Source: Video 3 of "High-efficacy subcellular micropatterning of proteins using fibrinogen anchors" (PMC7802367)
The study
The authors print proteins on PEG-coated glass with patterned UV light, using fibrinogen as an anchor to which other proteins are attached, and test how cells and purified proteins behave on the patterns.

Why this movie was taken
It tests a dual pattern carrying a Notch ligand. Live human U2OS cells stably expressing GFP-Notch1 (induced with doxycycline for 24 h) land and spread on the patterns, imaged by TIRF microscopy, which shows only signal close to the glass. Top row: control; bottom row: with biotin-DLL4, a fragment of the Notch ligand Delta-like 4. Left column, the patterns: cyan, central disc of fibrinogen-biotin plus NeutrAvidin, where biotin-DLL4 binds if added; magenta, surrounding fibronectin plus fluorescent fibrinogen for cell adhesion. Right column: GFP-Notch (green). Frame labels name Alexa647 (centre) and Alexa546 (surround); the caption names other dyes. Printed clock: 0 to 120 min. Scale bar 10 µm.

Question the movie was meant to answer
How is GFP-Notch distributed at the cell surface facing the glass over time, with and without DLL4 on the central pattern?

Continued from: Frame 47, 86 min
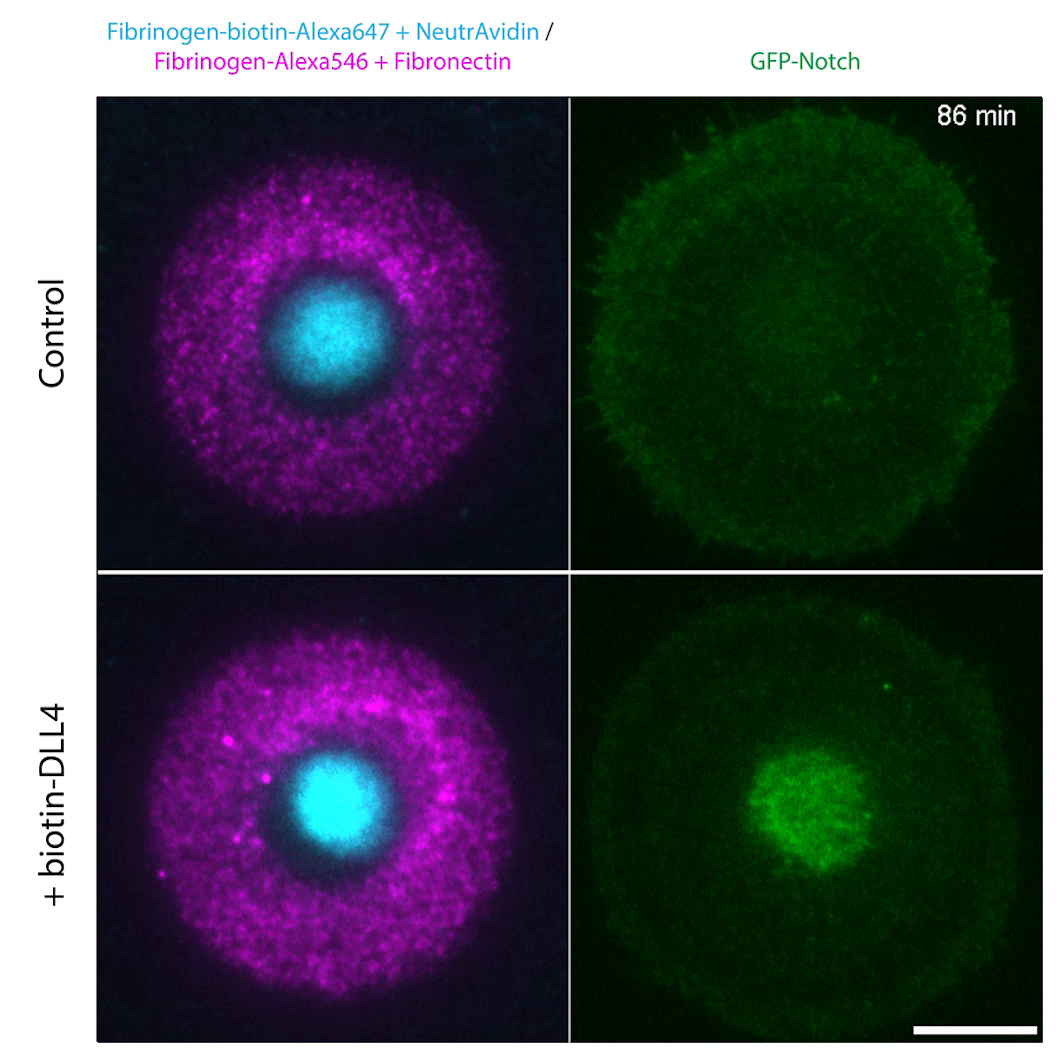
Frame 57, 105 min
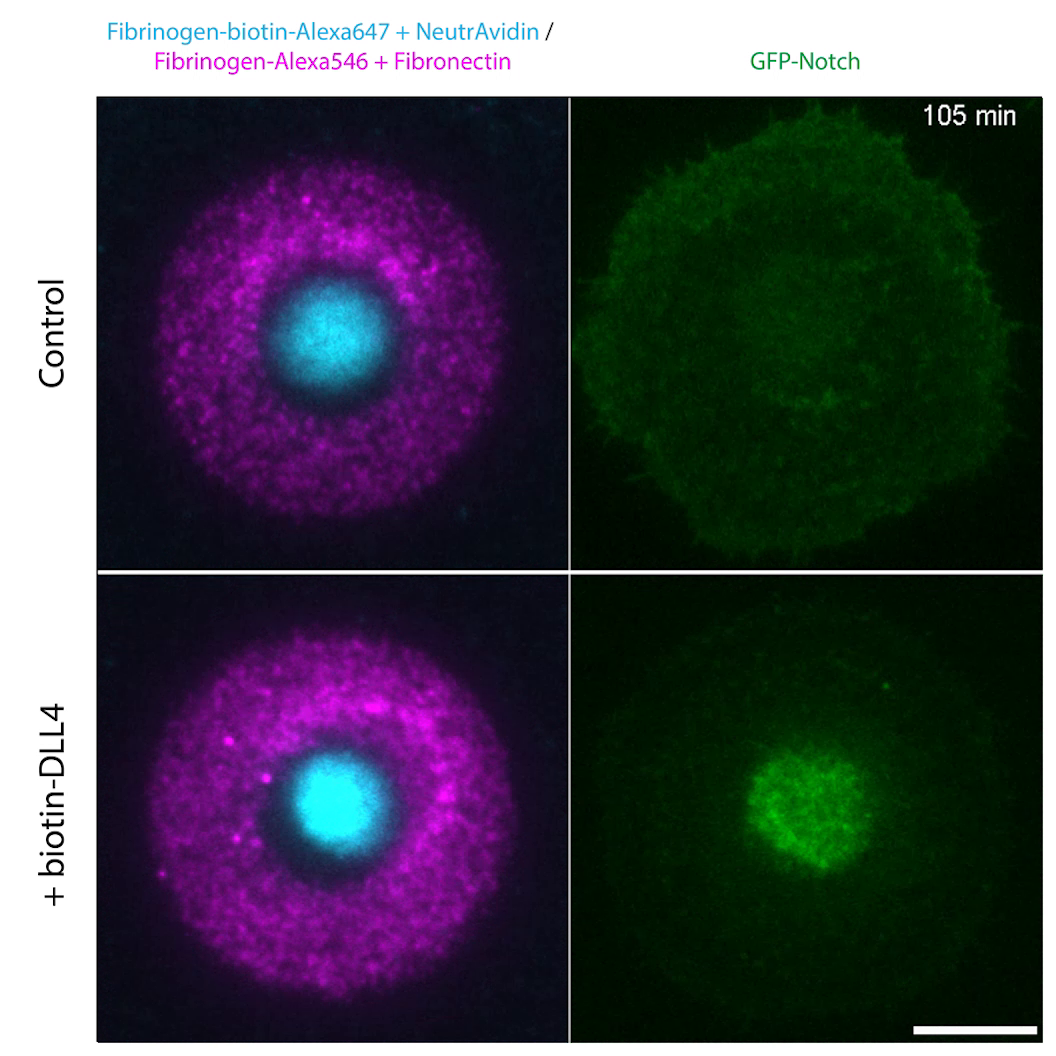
The control cell's margin breaks from a smooth outline into lobes, while the cell on DLL4 keeps its Notch over the ligand even as its surrounding signal fades. In the control, one side flattens by 98 min, and by 105 min several filopodia-bearing lobes alternate with shallow concavities. Uneven protrusion and actomyosin tension between adhesion sites could produce this shape. Its faint, off-centre patch does not strengthen, and the arc of small spots persists along one disc border, perhaps membrane folds or vesicles held where the surface changes.

On DLL4, the rim fades and its edge draws in by about half a micrometre, so that by 105 min rim signal is a little over half its 86 min level, whereas Notch over the disc is unchanged and sharply bounded. Looser peripheral contact is likely, with bleaching or loss of free Notch also possible; steady exchange at the disc could hide bleaching there. The last step, from 102 to 105 min, has a different character: the control's rim dips too, and fine detail in the DLL4 cell's membrane softens, so a focus change probably adds to the fade. That makes receptor depletion hard to establish.

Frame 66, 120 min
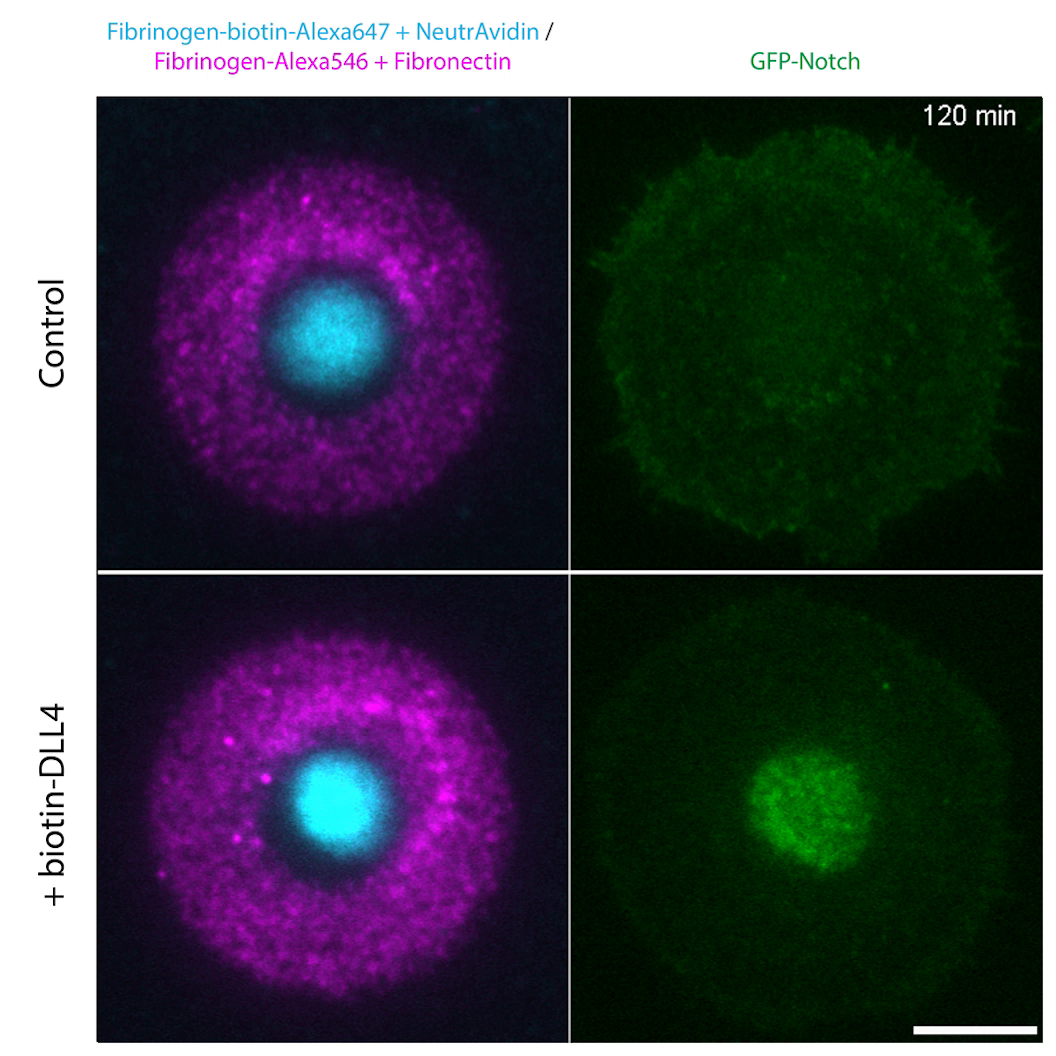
Both cells end the movie with Notch distributed by ligand, not by cell shape. On DLL4, the faint rim strengthens again from 109 min and outlines a nearly round footprint at 120 min, but regains only about half of what it lost after 86 min. The control's rim brightens at 109 min too, so focus probably explains much of the rebound, while the slower fade remains. Notch over the disc stays granular and sharply bounded, losing only about 6% since 105 min, with its brighter grains still in the places they held an hour ago. Long-lived complexes could do this, but so could receptors continuously exchanging at fixed ligand sites; total intensity cannot separate these, nor show cleavage.

The control's margin keeps remodelling: lobes shift within minutes, parts of the edge draw in by 1–2 µm, and a thin lobe appears by 120 min. Fine spikes there may be filopodia or retraction fibres. Its Notch remains diffuse with a weak central rise, and the spots near one disc border rearrange but persist, which suggests a lasting local contact or membrane feature rather than DLL4-like capture.

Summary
Notch1 in the plasma membrane meets a printed substitute for a neighbouring cell: fibronectin lets the cell spread, while the central disc can present DLL4. Each cell first appeared as haze, probably a rounded body above the glass, then spread from an attachment beside the pattern. On DLL4, adherent membrane reached the disc by about 15 min, and Notch was enriched there almost at once. The cell had pulled in its tail and was nearly fully spread by 26 min. Notch kept accumulating with a time constant of about 16 min, reached most of its final level by 52 min and a plateau by about 64–68 min, then fell only slightly by 120 min, staying sharply bounded. Diffusion followed by capture is the likely mechanism; a plateau could reflect saturation or balanced gain and loss.

The control cell arrived later, crossing the disc between about 26 and 41 min. It pulled in its tail by 52–68 min and became nearly round, while its edge kept remodelling into lobes through 120 min. Its Notch remained diffuse and stronger at the rim. A faint central rise lay where the early haze had been, displaced from the disc. GFP position shows where the receptor gathers, not whether it is cleaved or signalling.

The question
With DLL4, GFP-Notch concentrates over the central disc soon after contact, builds to about five times the neighbouring membrane signal and remains there. Without it, Notch stays spread across the adherent surface, with a central rise of about 1.5-fold that is probably mostly cell-body light. The 52, 86 and 120 min frames show this best because both cells then cover their patterns; 15–26 min shows the onset. For these two cells, the movie answers the distribution question clearly. It supports DLL4 capture only partly as a mechanism: there is one cell per condition, expression may differ, closer membrane contact could add TIRF signal, and the disc label is brighter in the DLL4 condition, so anchor density may not match.

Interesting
1. Peripheral Notch on DLL4 fades mainly after about 60 min: membrane over fibronectin loses about a quarter of its signal by 120 min, against about a tenth in the control. A disc that depletes free receptor should have dimmed the periphery while it was filling, before 52 min, yet the periphery then held. Looser contact or bleaching is likelier, and a dip shared by both cells' rims at 105 min points to focus there. Confidence is moderate against depletion, low on the cause. A membrane marker, total-cell GFP and photobleaching of the periphery would separate these.

2. The control's leading edge lagged over the disc, becoming concave between two lobes at 26–34 min, then caught up by 37 min. The disc lies in a gap in the fibronectin and probably offers weaker integrin grip, with tension between lobes straightening the edge. Confidence is moderate that it lagged, low on why. Image paxillin and actin, and vary the disc coating.

3. Captured Notch is granular, and its brighter grains stay in place from 52 to 120 min. Uneven, immobile ligand or long-lived receptor-ligand clusters could fix them; drifting clusters or cytoskeletal folds fit less well. Confidence is moderate that they are fixed, low on why. Label DLL4 directly to compare its texture with Notch, and photobleach the disc to test whether the stable signal hides receptor exchange.

